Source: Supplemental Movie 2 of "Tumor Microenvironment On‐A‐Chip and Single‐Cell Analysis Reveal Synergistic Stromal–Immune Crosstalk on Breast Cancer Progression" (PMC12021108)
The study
The authors build a 3D microfluidic chip with a central tumor region (Sum159 triple-negative breast cancer cells in collagen I and Matrigel) surrounded by a stroma region (collagen I). The stroma is left without cells or loaded with patient-derived cancer-associated fibroblasts (CAFs), macrophages, or both, and the behaviour of each cell type is compared.

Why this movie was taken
It is the cancer cell plus CAF condition (CoCAF, no macrophages), one of a set of movies used to track single cells in the 3D stroma. Sum159 cells express mCherry (red); CAFs are unlabeled and seen only in the grey transmitted-light image. Single panel. Numbered coloured dots and lines are manual tracks of ten cells, presumably Sum159; track colours only tell cells apart. Filming began after about 48 h of culture together, at 10x, one frame every 45 min; the printed clock (hours:minutes) runs from 00:00 to 16:30. Scale bar 50 µm.

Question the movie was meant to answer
How do individual cancer cells move through the 3D stroma when CAFs are present, in speed, distance and direction?

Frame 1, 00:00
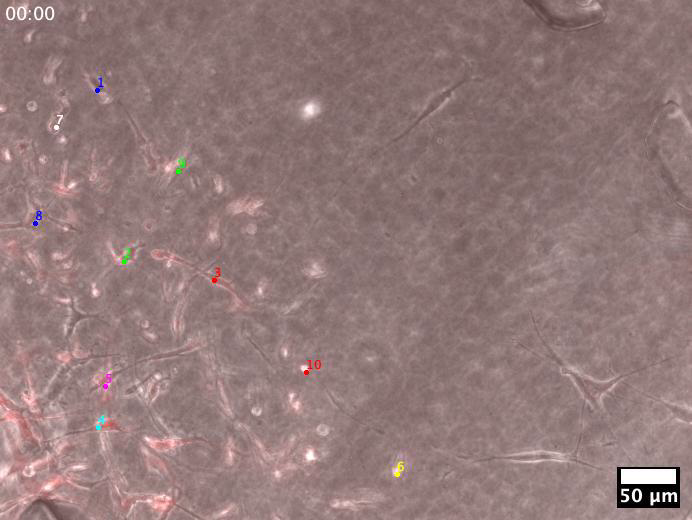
Sum159 cells have probably already spread from the tumor region into the collagen during 48 h of co-culture: mCherry-bearing cells crowd one side of the field and thin out toward gel where almost none are seen. Tracked cells 6 and 10 lie near the front of this gradient, though one frame cannot show when or how they got there.

Sum159 is a mesenchymal-like line, and such cells typically invade singly, extending an actin-rich protrusion, gripping fibres through integrins, pulling with actomyosin, and squeezing through or digesting the matrix. Shapes here are mixed: the form marked 3 spans roughly 90 µm but carries two mCherry-brighter bodies joined by a thin strand, so it may be one stretched cell or two in line, whereas cells 6 and 10 look compact and could be between steps, dividing, unhealthy or seen end-on.

The unlabelled spindle and stellate cells in the sparse gel are most likely CAFs, and the study's companion CAF movie tracks three of them as such; their processes reach many tens of micrometres. Similar mCherry-poor cells lie among the cancer cells, so the two populations already intermingle, although dim Sum159 cells could be mistaken for CAFs. In other systems CAFs align collagen, open tracks and secrete factors such as CXCL12 and TGF-β. The tracks will probe how fast, how far and how directionally cancer cells move beside them; isolating the CAF effect requires the CAF-free condition.

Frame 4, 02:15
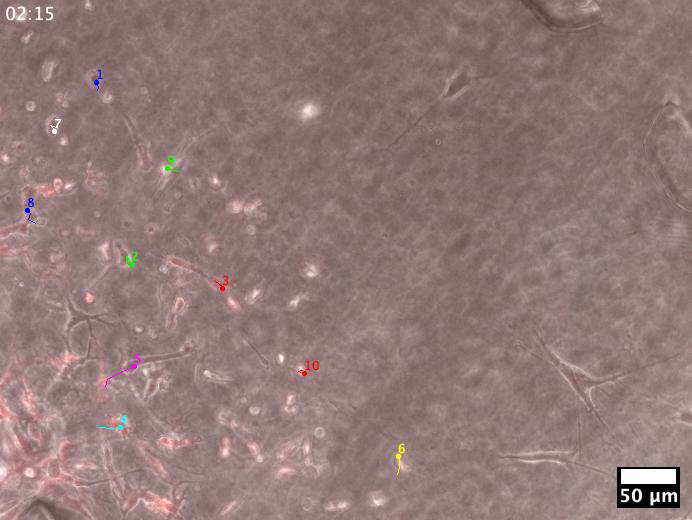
The cancer cells are moving as individuals rather than as a front: over 2.25 h neighbours differ widely in speed and share no direction. Dot 5 moves farthest, about 33 µm, but the mCherry body stays where it started. The dot leaves that body and follows the rear of a long, mCherry-poor spindle as the rear pulls in about 15 µm; the spindle's far tip also draws back slightly, so it is shortening rather than advancing. It may be a CAF or a very dim Sum159 cell. Cells 2, 7 and 10 mostly jitter in place. Cell 4 makes most of its roughly 20 µm shift in the first 45 min, then slows. Cell 6, compact earlier, advances steadily by about 15 µm, so it is probably alive and motile. Dot 8 heads about 14 µm along a grey process, not toward the sparse gel, whereas dot 9 merely shifts onto a bright body that stays put.

The CAFs are motile too. The upper spindle's body slides about 25 µm toward one end, trailing a thin tail, as expected of a fibroblast whose actomyosin pulls its nucleus along an adherent process. A stellate, mCherry-poor cell among the cancer cells extends a new arm, probably tugging on collagen, though fibre movement is not resolved.

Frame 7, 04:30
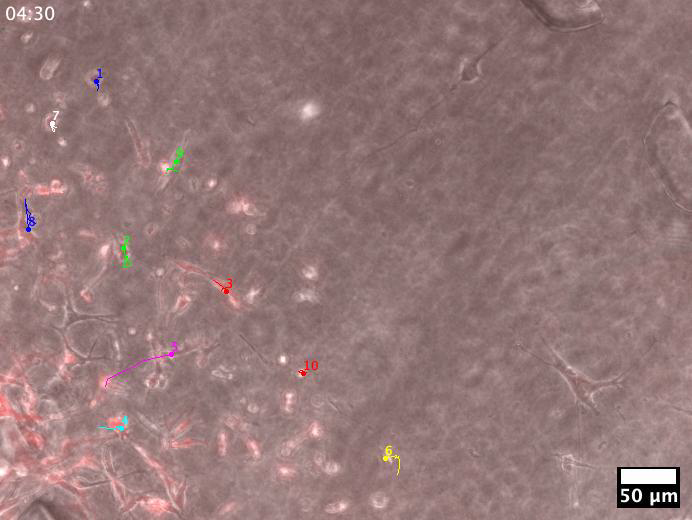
The cells keep stepping individually, and few hold a direction: some drift along an axis while others reverse or turn. Dot 5 covers roughly 35 µm, mostly after 03:00, but until 03:45 the mCherry-poor spindle beneath it keeps shortening, its rear pulling forward while its tip stays nearly fixed. This looks like contractility drawing in a tail behind an anchored front, so the dot's travel overstates any forward migration. By 04:30 a dim mCherry body lies under the dot; either the spindle has come into focus or the track has passed to another cell. The brighter mCherry patch still stays near the start. Cell 6 turns toward the cancer-rich side. Dot 9 slides along a faint process while its bright body stays put. Dot 8 reverses by about 27 µm in the last 45 min, leaving a grey process for an mCherry-bearing spindle, possibly a switch between cells or ends of one cell. Cell 2 drifts about 15 µm; cells 1, 4, 7 and 10 barely move.

The lower CAF spindle abruptly withdraws its long process by 03:00, then becomes compact with short protrusions, probably detaching its adhesions to repolarize, though rounding before division is possible. The upper one keeps advancing behind a long leading process.

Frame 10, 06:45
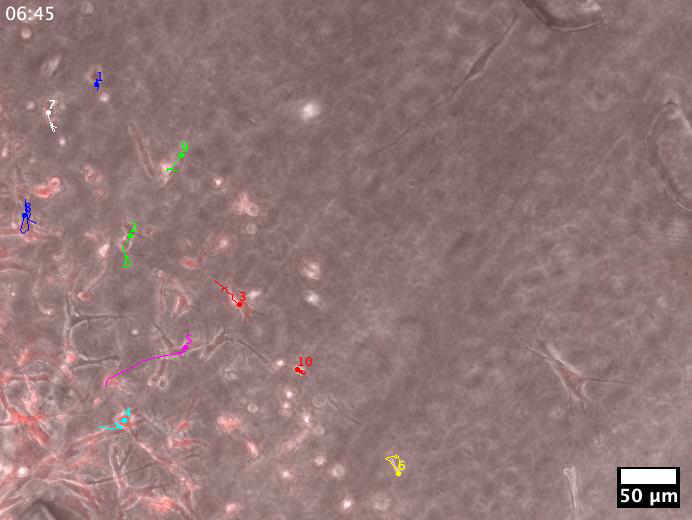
Cancer cell motility stays individual and intermittent, with cells alternating between steps and pauses. Cell 5 slows to about 13 µm over the interval. Its dot now sits on a dim but clearly mCherry-bearing body, so the track marks a Sum159 cell at this stage. Just beyond it, a forked grey body without clear mCherry has emerged by 05:15; it is probably a separate CAF spreading its arms, and the two lie nearly end to end. Cell 6 steps back about 13 µm in the last 45 min and ends almost where it began, and dot 8 also loops back, so distance travelled far exceeds net displacement. Cells 2 and 7 show they were pausing, each now shifting 11–13 µm, while cells 1 and 10 stay put.

Cell 3 advances about 17 µm with a branched front, and by 06:00 a wide gap has opened between it and a compact mCherry body behind. The earlier 90 µm form was therefore probably two cells in line.

The compact lower CAF re-elongates as one spindle at right angles to its old axis, favouring repolarization over division. The stellate CAF above it loses its downward thread and narrows, while the upper CAF slides about 13 µm along its leading process.

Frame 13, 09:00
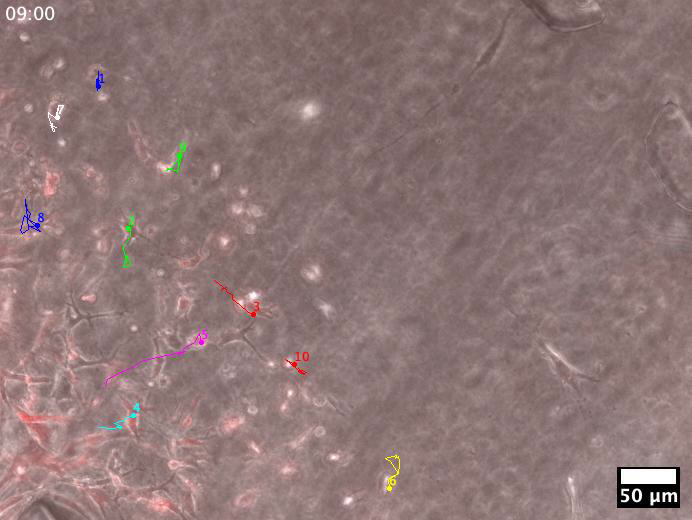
The cancer cells keep taking steps but often undo them, so path length grows faster than net displacement. Cell 10 steps out about 15 µm by 08:15 and takes back about 9 µm; cells 1 and 8 also shuttle, as if protrusions pull briefly without a lasting front, while dot 9 again slides along its process. Cell 3 holds its axis, gaining about 10 µm by 07:30 before slowing, while cell 6 commits to a new direction and moves about 17 µm.

Cell 5 advances until 08:15, stretched end to end with the forked CAF, then steps back about 8 µm and draws up into a compact mCherry body, so a gap opens between them. The CAF moves on by roughly 15 µm, one of its arms lying along a thin thread already present in the gel at 00:00, which suggests contact guidance by a fibre or old cell track. Cell 5 may use the same path, though one shared route cannot show this.

The stellate CAF in sparse gel loses its sideways arm and narrows, probably repolarizing, although focus drift could hide thin processes. The upper CAF glides about 15 µm farther from the cancer cells, and the thin tail behind it now carries a small swelling, as a stretched cell remnant might.

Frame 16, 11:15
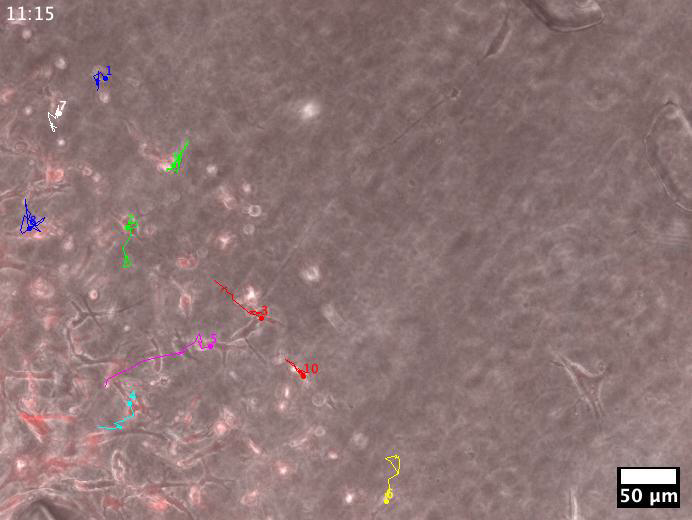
The cancer cells mostly probe and retract, with few making lasting progress. Dot 9 edges forward until 10:30, then drops back about 25 µm while the cell's bright body stays put, so this is a switch along one process rather than body movement; dot 8 similarly gives up its advance, and cells 2 and 3 shuttle by roughly 10 µm. Cell 6 makes a net gain of about 11 µm, cell 10 only returns to near its starting place, and cell 4 turns and steps mainly after 10:30.

Cell 5 stalls, then sends out a branched process from its compact, mCherry-bearing body: short at 10:30, about 35 µm long by 11:15, reaching past the near end of the forked CAF, while the dot moves about 8 µm the same way. The faint mCherry in the process marks it as cell 5's own protrusion. It may be following the CAF's arm or the same fibres; touching is not resolved. The CAF's body meanwhile leans toward cell 3.

The stellate CAF in sparse gel shifts about 20 µm and broadens into a multi-armed shape. The upper CAF's body shortens and slides forward; its rear has come free, leaving a straight thread that ends in a small round knob tens of micrometres behind it.

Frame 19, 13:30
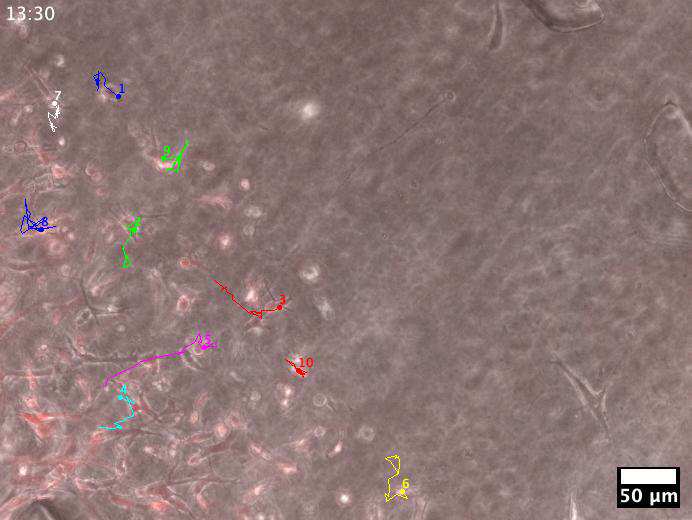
Several cancer cells now step toward open gel, but gains are still partly undone. Cell 1, nearly static until now, drifts about 20 µm over successive frames, showing that its long quiet phase was a pause. Cell 3 turns and gains about 18 µm, mostly between 12:00 and 12:45. Dots 6 and 8 advance about 20 µm by 12:45, then give some back, dot 8 roughly half.

Cell 5 fails to convert its protrusion into a step. The long branched process has shrunk to a stub by 12:00, the body tilts toward it again at 12:45, and by 13:30 the cell has rounded up and slipped back about 12 µm. Its adhesions at the tip probably did not hold, or the path ahead was taken. The forked CAF slides on against cell 3 and compacts; cell 3's step falls in the same period, so pulling or shared fibres are possible, but coincidence or focus drift could explain it. Behind cell 5, a grey, probable CAF process lengthens by roughly 20 µm close to its earlier route, perhaps along the same fibres.

The upper CAF turns onto a new heading, and the thread it left stays in the gel with its knob: probably a retraction fibre, or collagen it aligned. The stellate CAF thins but keeps its arms.

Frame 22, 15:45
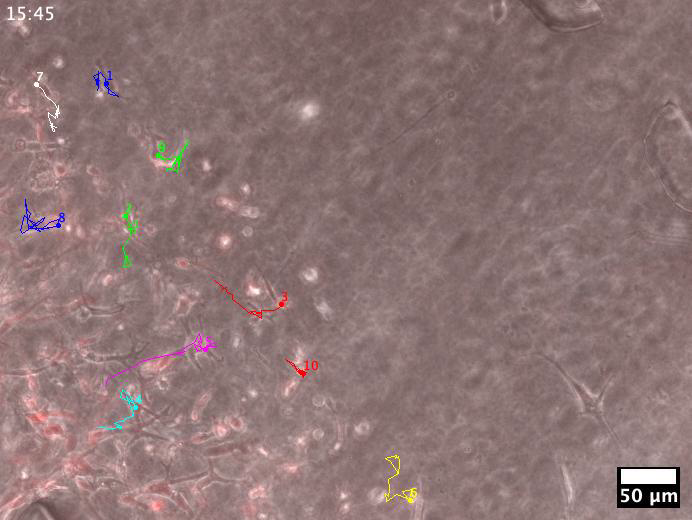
The cancer cells keep separating into movers and shuttlers, with no shared outward drift: the step toward open gel at 13:30 does not last for all. Cell 7, mostly jittering before, makes its longest directed run, about 24 µm in successive steps away from the open gel. It is now a spindle rather than its earlier compact form, as expected when a mesenchymal cell polarizes before it moves. Cell 8 moves about 16 µm the opposite way, slightly past its earlier limit. Cell 1 gives back most of its recent advance and cell 4 turns around after 14:15, while cell 3 stalls. Cell 5 loops by about 11 µm and ends where it began, now bristling with thin protrusions, as if probing without a dominant front.

A second mCherry-bearing cell now lies on the route behind cell 5 and by 15:00 points a process at it, so cancer cells may reuse one path. The presumed CAF process beside it holds its length and forks at the tip. The stellate CAF keeps three arms and widens its fork, suggesting continued probing. The upper CAF draws up its rear as it leaves the field; its thread and knob persist without a cell body, fitting a retraction fibre or aligned collagen.

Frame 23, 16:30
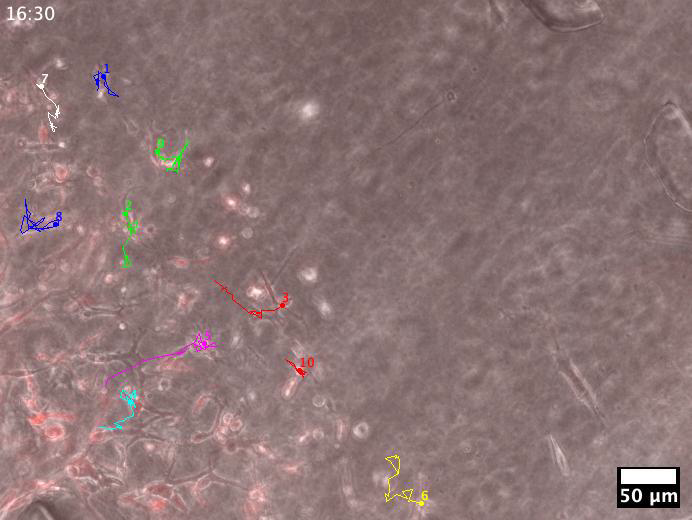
The cancer cells finish as they have behaved throughout, mostly pausing or taking small steps they partly undo. Cell 6 makes one of the clearer gains, about 9 µm toward open gel, although it is out of focus, whereas cell 7 gives back about 5 µm of its run and cell 4 shifts about 6 µm back toward its earlier loops. Cells 3, 5, 8 and 10 move too little to separate from tracking error. Over 16.5 h, dot 5 ends roughly 95 µm from its start and cell 3 about 65 µm, both toward the sparser gel. Cell 3's distance is real body movement, but much of dot 5's was gained early, when it left one mCherry cell and followed a shortening grey spindle. Several others end close to home.

The CAFs again reshape more than the tracked cells move. The three-armed one loses its side arm and narrows to a spindle, supporting continued probing, while the spindle below it slides about 25 µm in 45 min. Probable CAF arms near cell 4 also rearrange. The upper thread persists without a cell, its knob still at the end, fitting cell residue or aligned collagen. Whether CAFs cause the long runs needs the CAF-free comparison.

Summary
Sum159 cells move through this collagen as individuals, alternating brief runs with pauses and reversals. This suits a mesenchymal cycle of protrusion, adhesion and contraction, though none of those molecules is seen. At 00:00 the mCherry cells already thin out toward open gel. Dot 5 travels farthest, about 95 µm by 09:00, but early on it leaves an mCherry cell that stays put and follows the rear of a shortening, mCherry-poor spindle; a dim mCherry body lies under it only from about 04:30. Afterwards cell 5 rounds up, extends a branched protrusion about 35 µm long by 11:15, and withdraws it without following. Cell 3 is the best-supported mover, advancing in steps until about 13:30 and ending roughly 65 µm away. Cells 1 and 7 show late runs after long quiet phases (by 13:30 and 15:45), so stillness was often a pause. Cell 10 ends about 6 µm from its start.

Unlabelled spindle and stellate cells, three of them tracked as CAFs in the study's companion movie, reshape more dramatically: they withdraw and regrow processes, slide their bodies along them, and turn. The upper one travels away from the tumor side and is leaving the field by 15:45. CAF-driven matrix remodelling is plausible but not shown.

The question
This movie answers it partly. Summed over 45 min steps, paths are about 96 to 206 µm, or 6 to 12 µm/h; without the two uncertain tracks, 5 and 8, the range is 6 to 9 µm/h. Net displacement over 16.5 h is only 6 to 97 µm. Most paths are tortuous: cells 1, 8 and 10 end within 20 µm of home, while cells 3 and 5 are the most directional, cell 3's net distance being just over half its path. The slight mean bias toward open gel comes mainly from those two; cells 7 and 9 end the other way. Ten hand-picked 2D tracks miss depth, some dots slide along processes while the body stays put (cell 9), and early track 5 overstates migration. In the CAF-free companion movie ten tracked cells end roughly 3 to 86 µm from their starts, again with one outlier. The ranges overlap, so one field each cannot assign a CAF effect.

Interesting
First, the upper CAF leaves a thin thread where its tail had been. A swelling appears on it by 09:00, the cell's rear is free by 11:15, and thread and knob persist to 16:30. I am confident of this, less sure whether it is a retraction fibre or aligned collagen; the knob favours cell residue. CAFs elsewhere leave membranous tracks in collagen, and such tracks steer cancer cells in culture (PMC10431708). A CAF membrane label with collagen reflection would distinguish these, and following Sum159 cells that meet a thread would test guidance.

Second, cell 5 lies end to end with a forked CAF, then reaches past the CAF's near end at 11:15 and retracts by 13:30, while another mCherry cell later appears on the route behind it. This could be contact guidance, shared fibres or coincidence; confidence is low. The CAF's own arm follows a thread present from 00:00. Labelled CAFs, fibre tracking and laser cutting of the protrusion or fibres would test it.

Third, the stellate CAF in sparse gel narrows by 09:00, re-broadens by 11:15, stays three-armed to 15:45 and narrows again at 16:30, suggesting probing without a stable front. Confidence is moderate, because focus drift can hide arms. Z-stacks with an actin reporter, with and without ROCK or Rac inhibition, would test this, and CAF-only gels would show whether cancer cells influence it.

